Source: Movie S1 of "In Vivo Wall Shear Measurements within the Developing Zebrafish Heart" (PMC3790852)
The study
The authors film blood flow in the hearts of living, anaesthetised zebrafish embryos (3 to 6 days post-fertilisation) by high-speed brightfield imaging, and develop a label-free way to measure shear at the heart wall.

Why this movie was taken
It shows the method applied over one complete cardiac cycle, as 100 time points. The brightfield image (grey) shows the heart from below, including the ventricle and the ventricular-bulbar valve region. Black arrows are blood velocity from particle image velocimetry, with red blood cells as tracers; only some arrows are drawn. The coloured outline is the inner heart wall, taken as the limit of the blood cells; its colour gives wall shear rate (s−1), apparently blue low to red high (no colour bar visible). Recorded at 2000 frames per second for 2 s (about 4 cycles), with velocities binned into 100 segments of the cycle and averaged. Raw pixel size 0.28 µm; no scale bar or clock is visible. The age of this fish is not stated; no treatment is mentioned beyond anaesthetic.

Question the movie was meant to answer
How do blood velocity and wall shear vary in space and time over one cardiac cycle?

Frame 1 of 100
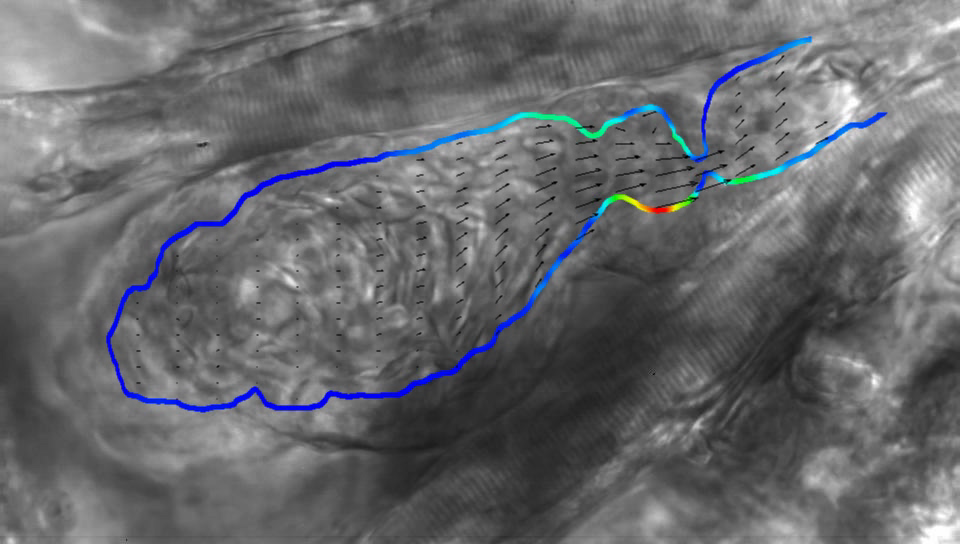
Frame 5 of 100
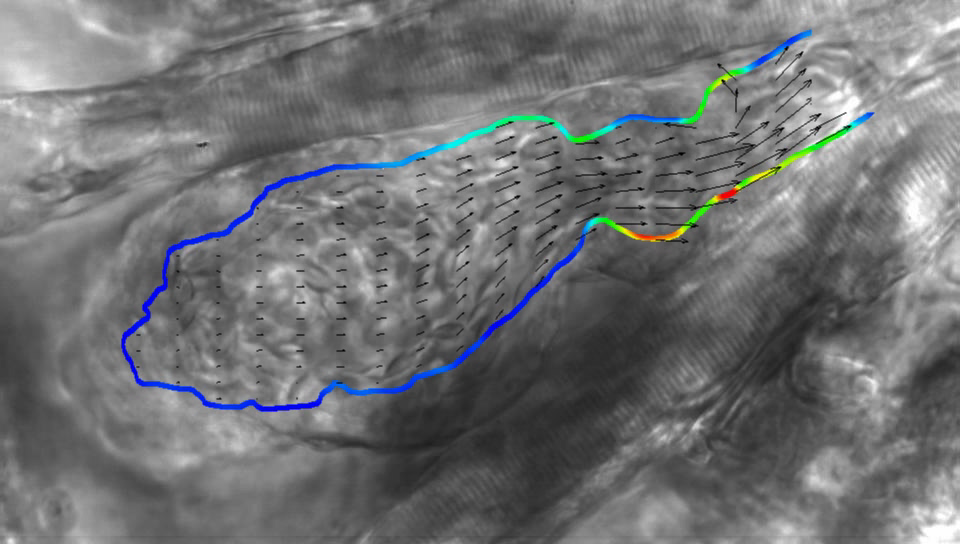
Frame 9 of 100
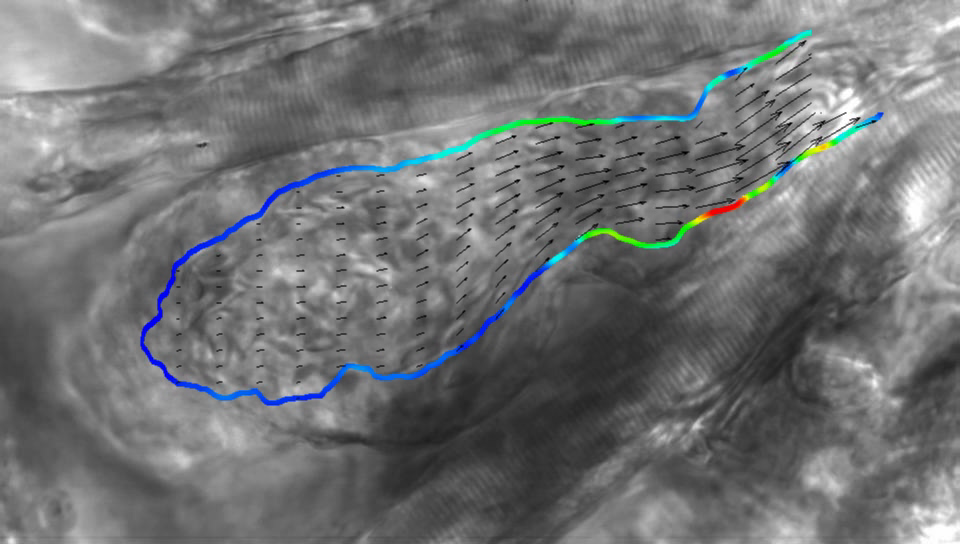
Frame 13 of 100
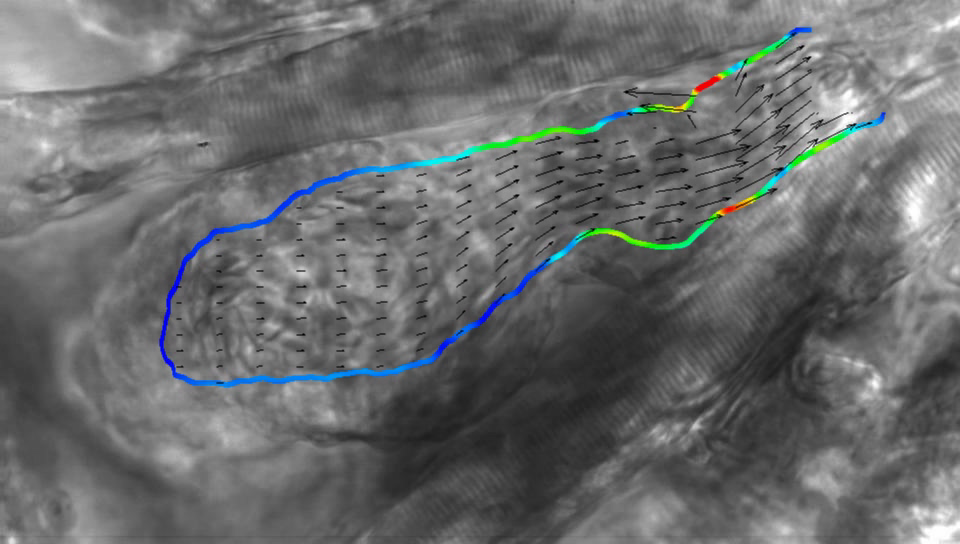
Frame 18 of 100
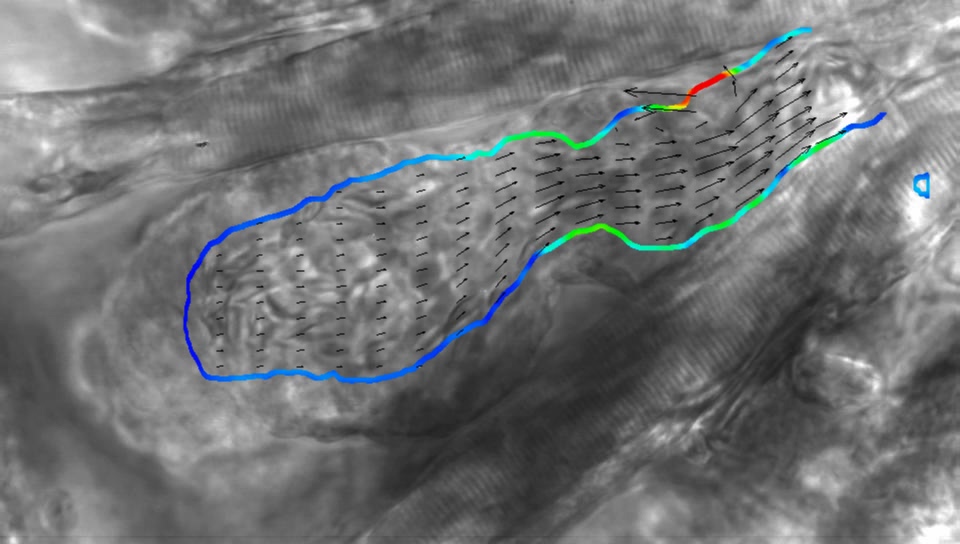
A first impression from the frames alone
Two outlet constrictions appear to work in series and out of phase. Seen: the neck pinches shut at about frames 36-39 while the pocket is still broadly continuous with the bulbus. The second constriction indents from both sides only much later (frames 59-63 and again 71-80), isolating a small pocket. At frame 100 blood moves in that pocket while the traced segments are still separate. At frame 1 the neck is open but the outer gap is tight, and it is wide by frames 3-5. So the ventricular side closes first and opens first. Inference: the outer constriction could be a bulbar inlet that collapses as pressure falls and is reopened by the next beat, a contractile conus-like segment, or the tips of long leaflets. A second barrier could back up an immature valve. The diastolic part is weaker because the outline loses stagnant cells.

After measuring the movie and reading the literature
Second heart-outlet constriction is probably a tracing artefact
In one baby zebrafish heartbeat the traced blood outline pinches at two places along the outlet, but the second pinch probably appears mainly because blood there slows and the software stops seeing it, so it is not good evidence for a second valve.

Three tests that would settle this cannot be run: imaging the labelled wall, following a second beat or fish, and viewing in three dimensions. A fourth, texture tracking, has a weak positive control. What follows concerns one fish and one heartbeat.

The heart outlet of a young zebrafish passes from the ventricle through a valved segment into the elastic bulbus. The coloured outline pinches there twice. The neck beside the ventricle shuts at frames 37-40 while the outer site is still over 100 px wide. The outer site shuts at frame 62, reopens to 39-59 px at frames 65-76, and is shut again for frames 78-100. The reported closing order is therefore present in the outline.

That outline is not tissue. It marks where the contrast of moving red cells crosses a threshold in a 64-pixel window. At the neck, motion drops to 2.6-3.4 while the pocket beyond still moves at 8.7-11.3, as a closing valve would give. At the outer site's first closure, blood-like motion continues in the upper half in 3 of 3 frames, about three times the still-tissue level, although the lower half is quiet. Well-tracked texture moves 1-13 px while the outline sweeps 38-74 px across it. On a grid, 35 of 72 outline crossings could be recognised before and after; 27 of those 35 were static and one moved inward. The outer walls shift 3-4 px.

Several results go the other way. Thirty-seven crossings could not be recognised. The neck control gave 15 of 23 static and 4 of 23 inward, not clearly different. Tissue beside the pocket does spring inward 10-13 px soon after the neck closes. After frame 78 everything there is still, so a late seal is neither shown nor excluded.

The one opening does not confirm that the ventricular side opens first: the outer site wakes with or just before the neck, and cell-like streaks lie in the supposedly closed gap at frames 98-100.

The paper describes one valve separating cells into two groups and draws the isolated pocket in Fig. 4d without comment; none of its nine figures measures two sites. The nearest paper opened shows chick outflow cushions closing from proximal to distal. Zebrafish of about this age have leaflets with sinuses. Most likely, at about 65%, the second barrier is a tracing artefact on top of ordinary leaflet recoil; the cause is inferred. A real second seal is kept at about 10%.

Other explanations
1. Base and tips of one leaflet/cushion pair, pocket as sinus. For: granular bulges, 10-13 px recoil at f42-47, two leaflets each with a sinus in all embryos by 86 hpf, half the crossings not recognised. Against: 27 of 35 recognised crossings static. About 20% as main cause; likely contributor. 
2. Passive bulbar-inlet collapse. For: bulbus outline falls from about 140 to 107 px. Against: adjacent outer walls move only 3-4 px. About 6%. 
3. Contractile conus-like second barrier. For: chick outflow tract closes proximally to distally. Against: no wall constriction tracked, earlier neck opening not confirmed. About 4%. 
4. Out-of-plane tilt or focus change. Untestable in one plane. About 5%.

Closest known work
Nearest opened: PMC3402486 (passages), chick HH18 outflow tract by 4D OCT; cushions meet and close the lumen 'proximally to distally to prevent backflow'. Same: upstream end closes first. Differs: chick, wall itself imaged. 
PMC11998914 (passages): zebrafish leaflets and sinuses by 78-86 hpf; same anatomy as the pocket, no timing of two sites in passages read. 
PMC6779468 (passages): zebrafish outflow cushions at 72 hpf, premature leaflets at 96 hpf, reversing flow until 144 hpf; no sequential constrictions in passages read. 
PMC4841765: search listing only, not opened. 
Left as new: only an unproven zebrafish version of sequential closure.

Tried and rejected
Mask filling failed because the contour is open at the bulbar end; replaced by edge-to-edge widths. Frame differences have a periodic whole-field component, probably lighting flicker, so motion was measured after high-pass filtering with tissue and muscle controls. Tracks with low correlation inside moving blood were not used. The neck was tried as positive control for texture motion and did not clearly discriminate: 4 of 23 inward versus 1 of 35 at the outer site, so the texture test is given less weight than before. Direction of the f98-100 streaks unresolved. Two further searches on valve timing found nothing closer.

